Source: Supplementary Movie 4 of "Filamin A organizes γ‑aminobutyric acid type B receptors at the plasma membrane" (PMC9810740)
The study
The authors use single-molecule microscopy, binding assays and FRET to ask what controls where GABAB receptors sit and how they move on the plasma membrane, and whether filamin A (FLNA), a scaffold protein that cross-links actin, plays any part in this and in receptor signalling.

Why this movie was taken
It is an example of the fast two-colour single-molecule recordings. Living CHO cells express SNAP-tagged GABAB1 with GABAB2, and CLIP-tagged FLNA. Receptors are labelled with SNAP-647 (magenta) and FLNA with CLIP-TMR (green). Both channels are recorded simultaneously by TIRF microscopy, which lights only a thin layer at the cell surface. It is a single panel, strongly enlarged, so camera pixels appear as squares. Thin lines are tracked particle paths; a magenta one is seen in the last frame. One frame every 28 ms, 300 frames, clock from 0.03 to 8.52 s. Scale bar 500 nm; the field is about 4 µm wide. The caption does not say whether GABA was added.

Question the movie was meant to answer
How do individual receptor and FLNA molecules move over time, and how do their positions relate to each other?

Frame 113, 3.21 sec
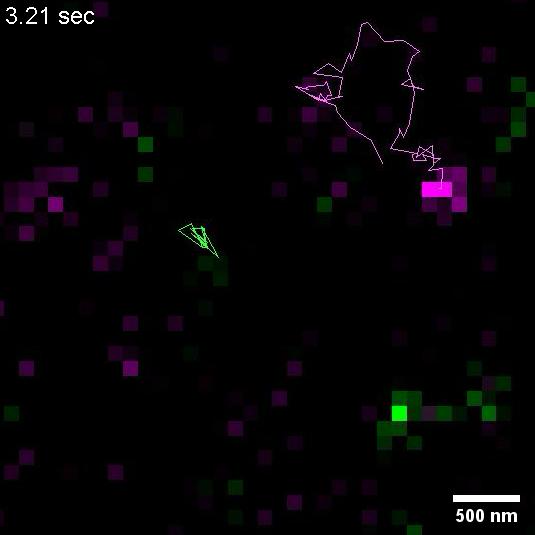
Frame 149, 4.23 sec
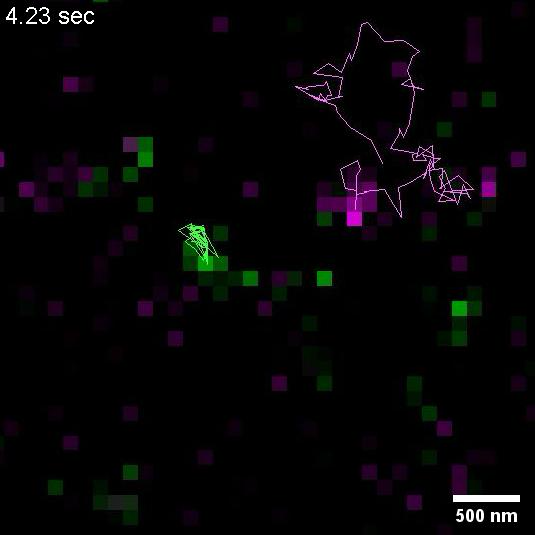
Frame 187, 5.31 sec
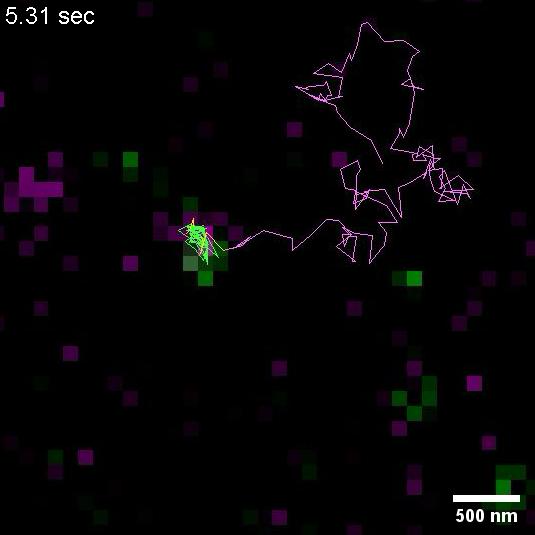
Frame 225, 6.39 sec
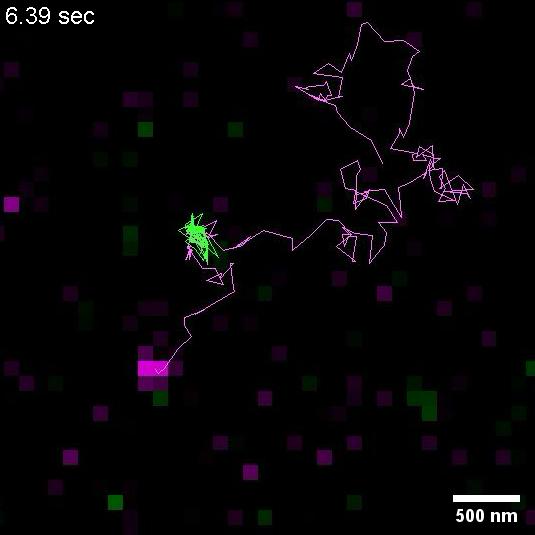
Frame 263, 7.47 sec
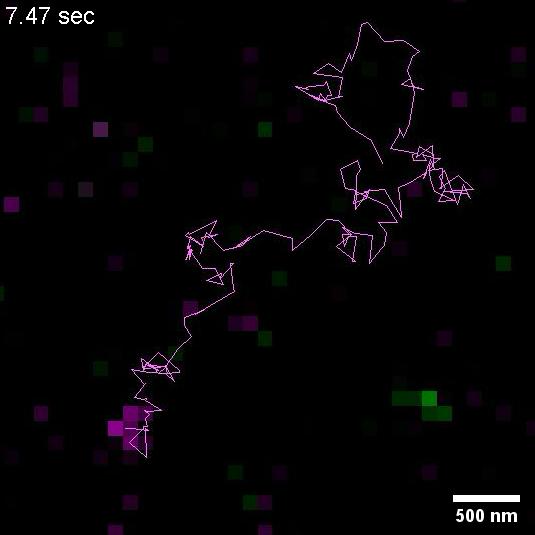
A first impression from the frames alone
A mobile receptor runs to an almost immobile FLNA, pauses on it for about 0.6 s, tightens late in the stay, then leaves alone. Seen: after a run of about 700 nm in 0.2 s, the receptor's path overlies the FLNA track from about 5.2 to 5.85 s. It packs into roughly 60 by 105 nm for the last 0.2 s, then exits while FLNA stays lit in place until 5.99 s. This is the only sustained overlap along the drawn track. Known: FLNA cross-links cortical actin and can bind membrane-protein tails. Inference: the late tightening may be a second stage of the encounter, from loose corralling to brief binding. Its end while FLNA is still lit shows a real departure, not loss of the FLNA dye. Binding, shared corralling and chance passage remain possible.

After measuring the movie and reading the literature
Receptor pauses at a filamin spot, then leaves
In 1 of 1 tracked encounters a GABAB receptor runs to a nearly still filamin A spot, lingers about 0.7 s and leaves, which the paper shows as its own example; the claimed late tightening is within what noise can give, and the same receptor pauses just as tightly soon afterwards where no labelled filamin is seen.

What could not be tested comes first. There is one receptor, one FLNA track and one encounter (1 of 1), and no other movie opened labels FLNA. Whether binding caused the stay cannot be decided here.

The event itself is real. A fast-moving GABAB receptor crosses to a nearly still filamin A spot, stays about 0.7 s and goes on alone. Fits to its pixels follow the drawn path and place it mostly about 30-180 nm from the drawn FLNA track in frames 184-205. The authors' overlay turns yellow there and reverts at frame 207. Figure 4d is this same episode, labelled 'Colocalization 0.73 sec', and a referee described it in the same terms.

I ran the first reader's proposed test with displaced FLNA positions. The stay at FLNA is longer than at 96.5-99% of displaced positions on the same path, and a free walker gives so tight a stay in only 5-8% of tracks. This counts against pure chance, although the positions are not independent and the example was selected. It counts for a real local slowing, not for its cause.

Evidence also runs the other way. At 6.3-7.0 s the same receptor stops again as tightly (Rg 96 against 103 nm) with almost no green beneath it (1.4 against 17.9). A pause in this track does not by itself indicate a visible FLNA; unlabelled FLNA, another actin contact or chance could explain the second one.

The claimed second stage, a tightening in the last 0.2 s, rests on eight positions (66 x 126 nm, Rg 48 nm). One unchanging trap gives some window that much tighter in 15% of simulations; the specific last window gives 2%, but it was chosen after seeing the data. The stage is not demonstrated.

The departure needs care. FLNA-site brightness falls more than threefold in one frame at frame 212, about 0.15 s after the drawn overlap ends, leaving a dim remainder until about 7.4 s. The overlap did end before the bright signal was lost, but only just, and more than one emitter may be present. The displayed green spot also lies about 210 nm from its own track, probably because coordinates and not images were registered (Methods); my check of this was inconclusive. White pixel overlap at frames 206-211 should not be read as contact.

Committed reading: transient confinement at or near an FLNA site, about 75%; chance pause, about 15%; two stages, about 5%. The paper reports the event and supplies population controls.

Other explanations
1) Chance pause of a freely diffusing receptor at FLNA. For: 5-8% of simulated free tracks contain such a stay somewhere, an FLNA-free pause of equal size exists in the same track, and the movie was selected. Against: the displaced-position test (0.9-3.5%). About 15%.
2) Two-stage encounter, corralling then binding. For: late Rg is half that of the whole stay; the last-window test gives 2%. Against: 15% for any window under one-state confinement; the 23 nm localisation error accounts for a good part of an Rg of 48 nm; 1 event. About 5%.
3) Registration or display error, with true contact at frames 206-211, just before the green drop. For: green spot about 210 nm off its drawn track; weak receptor-centred green excess at (-0.5,+0.2) blocks, not at the +0.7,+1.8 expected for unregistered green pixels; a 31-frame stay within 250 nm of the raw spot. Against: Methods register coordinates by beads to about 20 nm; stays around the raw spot are shorter than around the track at 150-200 nm; the bleed-through halves disagree. About 15%, overlapping with the main reading, since confinement near FLNA holds either way.
4) More than one emitter at the FLNA site. For: one-frame drop and a shift of about 85 nm. Against: dye state or focus change. About 50%, compatible with the main reading.

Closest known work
PMC9810740 (source, opened) is nearest: the same event in Fig. 4d. What is left over is only the claimed late tightening, which is not established.
PMC8394669 (opened at passages): transient trapping of single beta2-adrenergic receptors in CHO cells; same kind of trapping, no FLNA label.
PMC5500227 (opened at passages): Kv channels transiently confined near cortical actin; same kind of arrest, actin rather than FLNA.
PMC8807474 (abstract opening only): GABAB single-molecule tracking and stoichiometry; no FLNA in the opening shown.

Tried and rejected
Automatic extraction of drawn track heads lost the track after frame 174; spot fits were used instead and checked on the overlay. FLNA fits contaminated by drawn lines were redone with lines masked. Fits after about frame 270 leave the drawn track, so the tight windows at 270-296 were discarded, and the Brownian comparison of a check that included them was redone on frames 53-269. Bleed-through as a registration check was inconclusive; isolated magenta noise pixels gave no clear localised green leak. Green beneath the receptor was also slightly raised in two other slow stretches (4.1 in frames 100-126, 3.6 in 151-171, against 1.4-1.6 elsewhere), so a faint untracked FLNA contact there is not excluded.

